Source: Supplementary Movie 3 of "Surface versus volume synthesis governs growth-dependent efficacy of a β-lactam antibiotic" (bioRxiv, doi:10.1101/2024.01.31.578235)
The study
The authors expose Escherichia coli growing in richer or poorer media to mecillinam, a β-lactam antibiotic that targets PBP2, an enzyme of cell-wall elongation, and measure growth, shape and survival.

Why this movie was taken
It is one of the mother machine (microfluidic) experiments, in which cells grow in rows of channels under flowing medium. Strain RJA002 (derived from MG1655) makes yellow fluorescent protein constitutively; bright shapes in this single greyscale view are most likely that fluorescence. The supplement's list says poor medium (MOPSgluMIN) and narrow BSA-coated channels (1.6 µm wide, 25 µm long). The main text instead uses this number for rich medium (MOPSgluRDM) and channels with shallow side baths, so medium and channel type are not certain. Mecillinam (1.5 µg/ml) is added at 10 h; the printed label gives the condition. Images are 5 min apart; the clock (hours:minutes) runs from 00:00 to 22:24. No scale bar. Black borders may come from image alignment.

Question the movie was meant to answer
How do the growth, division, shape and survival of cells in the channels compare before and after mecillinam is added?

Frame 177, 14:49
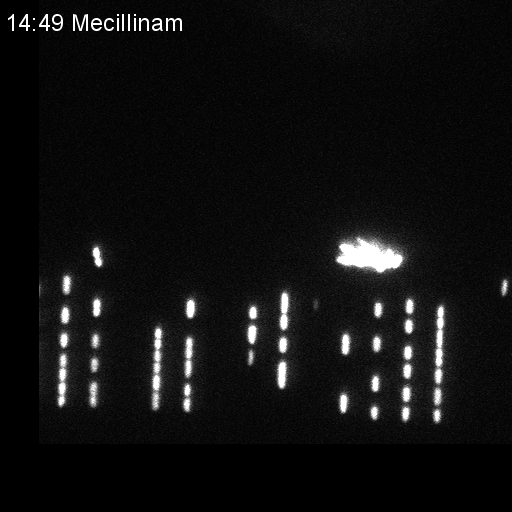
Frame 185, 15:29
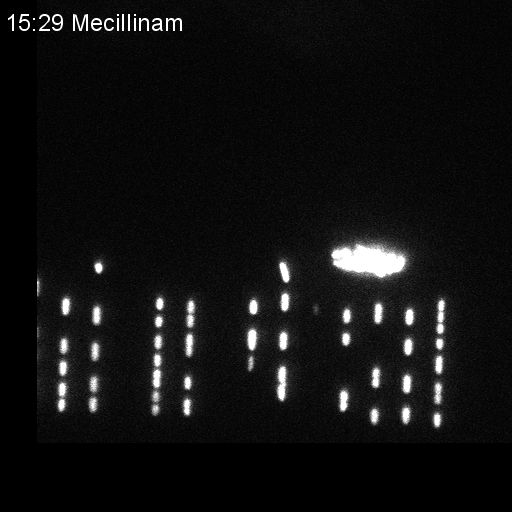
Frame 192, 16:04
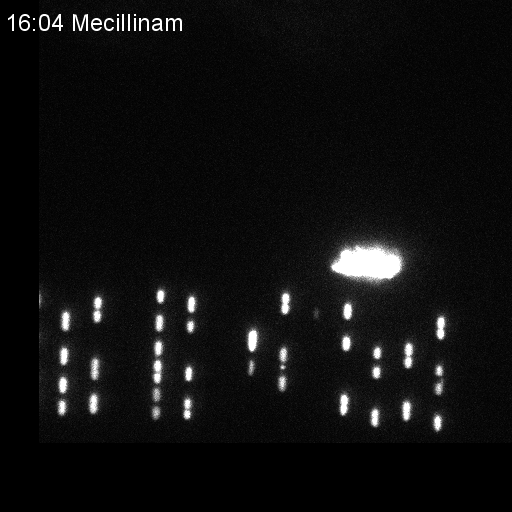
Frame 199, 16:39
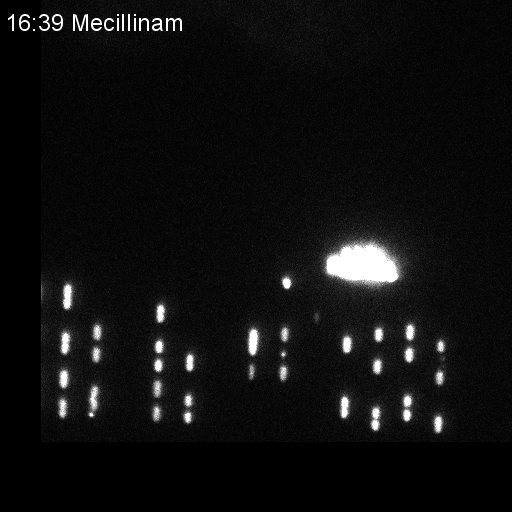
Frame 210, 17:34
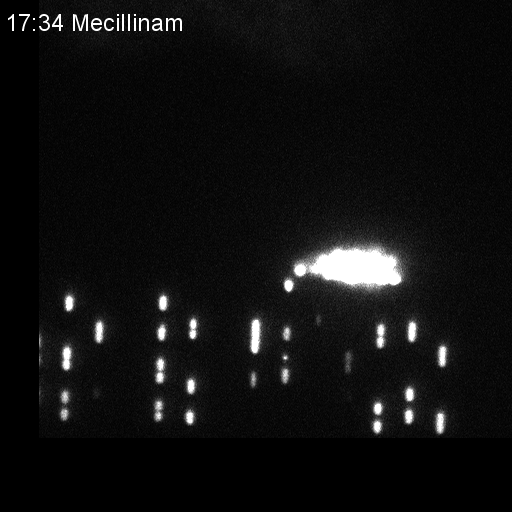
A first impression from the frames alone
Width stops rising while cells can still slide freely, which questions whether the channel walls set the limit. Frames and notes: width climbs for about 4–5 h and levels off near 27%, yet the cells still separate, slide past empty stretches and leave within minutes. Before the drug, one chain zigzagged inside its channel, so rods had lateral clearance. Inference: cells that slide this easily may not be pressed against the walls, so an intrinsic limit could be at work, such as division frequency set by FtsZ relative to growth or residual side-wall synthesis. The larger bodies outside would then need another explanation, for example faster growth in the feeding channel.

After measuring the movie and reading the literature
Drug-widened bacteria probably stop at channel walls
Bacteria treated with a wall-weakening antibiotic in narrow channels stop widening yet still slide; because a companion movie shows a few cells that appear to fill their channel also sliding, sliding does not argue for an internal size limit, although wall contact in this movie was never seen directly.

Mecillinam blocks sidewall elongation, so E. coli widens. Here the widening slows and levels off while cells still divide, slide and leave. The first reader took easy sliding to mean that the walls are not the limit. Wall contact in this movie cannot be tested, as it has no brightfield; but the inference from sliding fails on the one movie that has.

Width in the channels rises from about 4.5 to about 6.0 px, in 10 of 10 channels measurable at both times. The level is reached later than stated: 95% of the pooled rise comes near 16.3 h, and 5 of 10 channels were still rising over frames 199-212. The size of the rise is underestimated, because saturation hides part of it: clipping Movie 1's cells in the same way lowers their plateau from 6.89 to 6.05 px.

In Movie 4, brightfield after 3 h of drug on rich medium, wall contrast drops by about 60% where a cell lies and returns when it moves off. Both cells in the boxed channel slid; the one or two next door did not. That is two cells, enough to show that apparent filling and sliding can coexist, not how often. The channels were BSA-coated to reduce friction. In Movie 3 itself, large shifts between wide neighbours were seen in 9 of 175 ten-minute intervals.

Other results favour the walls. The earlier zigzag shows clearance before widening; tilt scatter then falls from about 4 to 1.3-1.6 degrees, graded with width at matched time, though rounder cells may contribute. Rich-medium cells start wider, yet both movies end near 8 px in a clip-aware fit. Without close side walls, median width goes from 7 to 20 px, and bodies outside the channels here are about twice as wide as those inside.

Some results go the other way. Movie 3's plateau is 6-8% below Movie 1's and more variable between channels (5.73-6.46 against 6.69-7.09 px). The authors' Fig. 5d puts confined cells at only about 1.1 µm. Poor-medium cells in bulk settle to stable small spheres, by eye near 2 µm. An intrinsic contribution therefore stays possible.

The source already reports the main point: cells spread to fill the channels, and side baths remove the stop (Fig. 5), although poor-medium width is not plotted. Untreated cells also follow channel width, even unsqueezed (PMC5938360). The finding is ordinary, with a small open question about the last few per cent.

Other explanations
(a) Intrinsic limit on poor medium (division or residual wall synthesis) sets the plateau just short of the walls, about 12%. For: poor-medium cells in bulk become small stable spheres (Fig. 1c); Movie 3 is slightly narrower and more variable than Movie 1; Fig. 5d. Against: those spheres look near 2 µm by eye, above 1.6 µm (rough); bodies outside are about twice as wide; tilt freedom falls.
(b) Plateau mainly from display saturation, about 5%. For: clipping removes about 0.8 px of plateau width. Against: Movie 1 plateaus without clipping; unsaturated Movie 3 cells also widen to 6.28 px, though their time course was not fitted.
(c) Larger outside bodies owe their size to better feeding: may contribute, not tested for poor medium. Movie 2 shows in-channel cells widen when given side space, but on rich medium.
(d) Tilt fall reflects shorter, rounder cells rather than lost clearance: possible contributor, not separated.
The remaining few per cent is other causes, including slow loss of drug activity (the authors give a half-life above 6 h), which was not tested.

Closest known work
Nearest: the source preprint 10.1101/2024.01.31.578235 (opened), same movies, same wall explanation.
PMC5938360 (opened, passages): untreated E. coli in 0.7-1.0 µm mother-machine channels; width rises linearly with channel width; walls limit it at 0.7 µm, but at 0.9-1.0 µm cells are narrower than the channel and not squeezed. Same: width follows the channel, with or without squeezing. Differs: no mecillinam.
PMC12528386 (opened, passages): A22 or compression under a membrane widens E. coli and activates Rcs; no channel limit on mecillinam widening.
PMC7576201 (abstract opening only): straight channels used to set E. coli width. PMC12826052 (abstract opening only): ppGpp and PBP2-inhibitor resistance, relevant to rival (a).
Left as new: only the unplotted poor-medium width course and loss of tilt freedom in this movie, which are details of a reported effect.

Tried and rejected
Width fits over all bright maxima were contaminated by the outside cluster after frame 193; replaced by in-channel fits. A direct test in µm against 1.6 µm was rejected: fitted diameter shifts by 1-2 px with the assumed PSF. Lateral scatter after frame 217 discarded (few cells anchor the grid). A pixelwise wall-contrast map in Movie 4 was noisy; replaced by the same-pixel early/late comparison. On checking, my first claim of '3 of 3 movies agree' and 87% was narrowed: Movie 4 rests on 2 moving cells, and only half the Movie 3 channels had clearly stopped widening by frame 212.

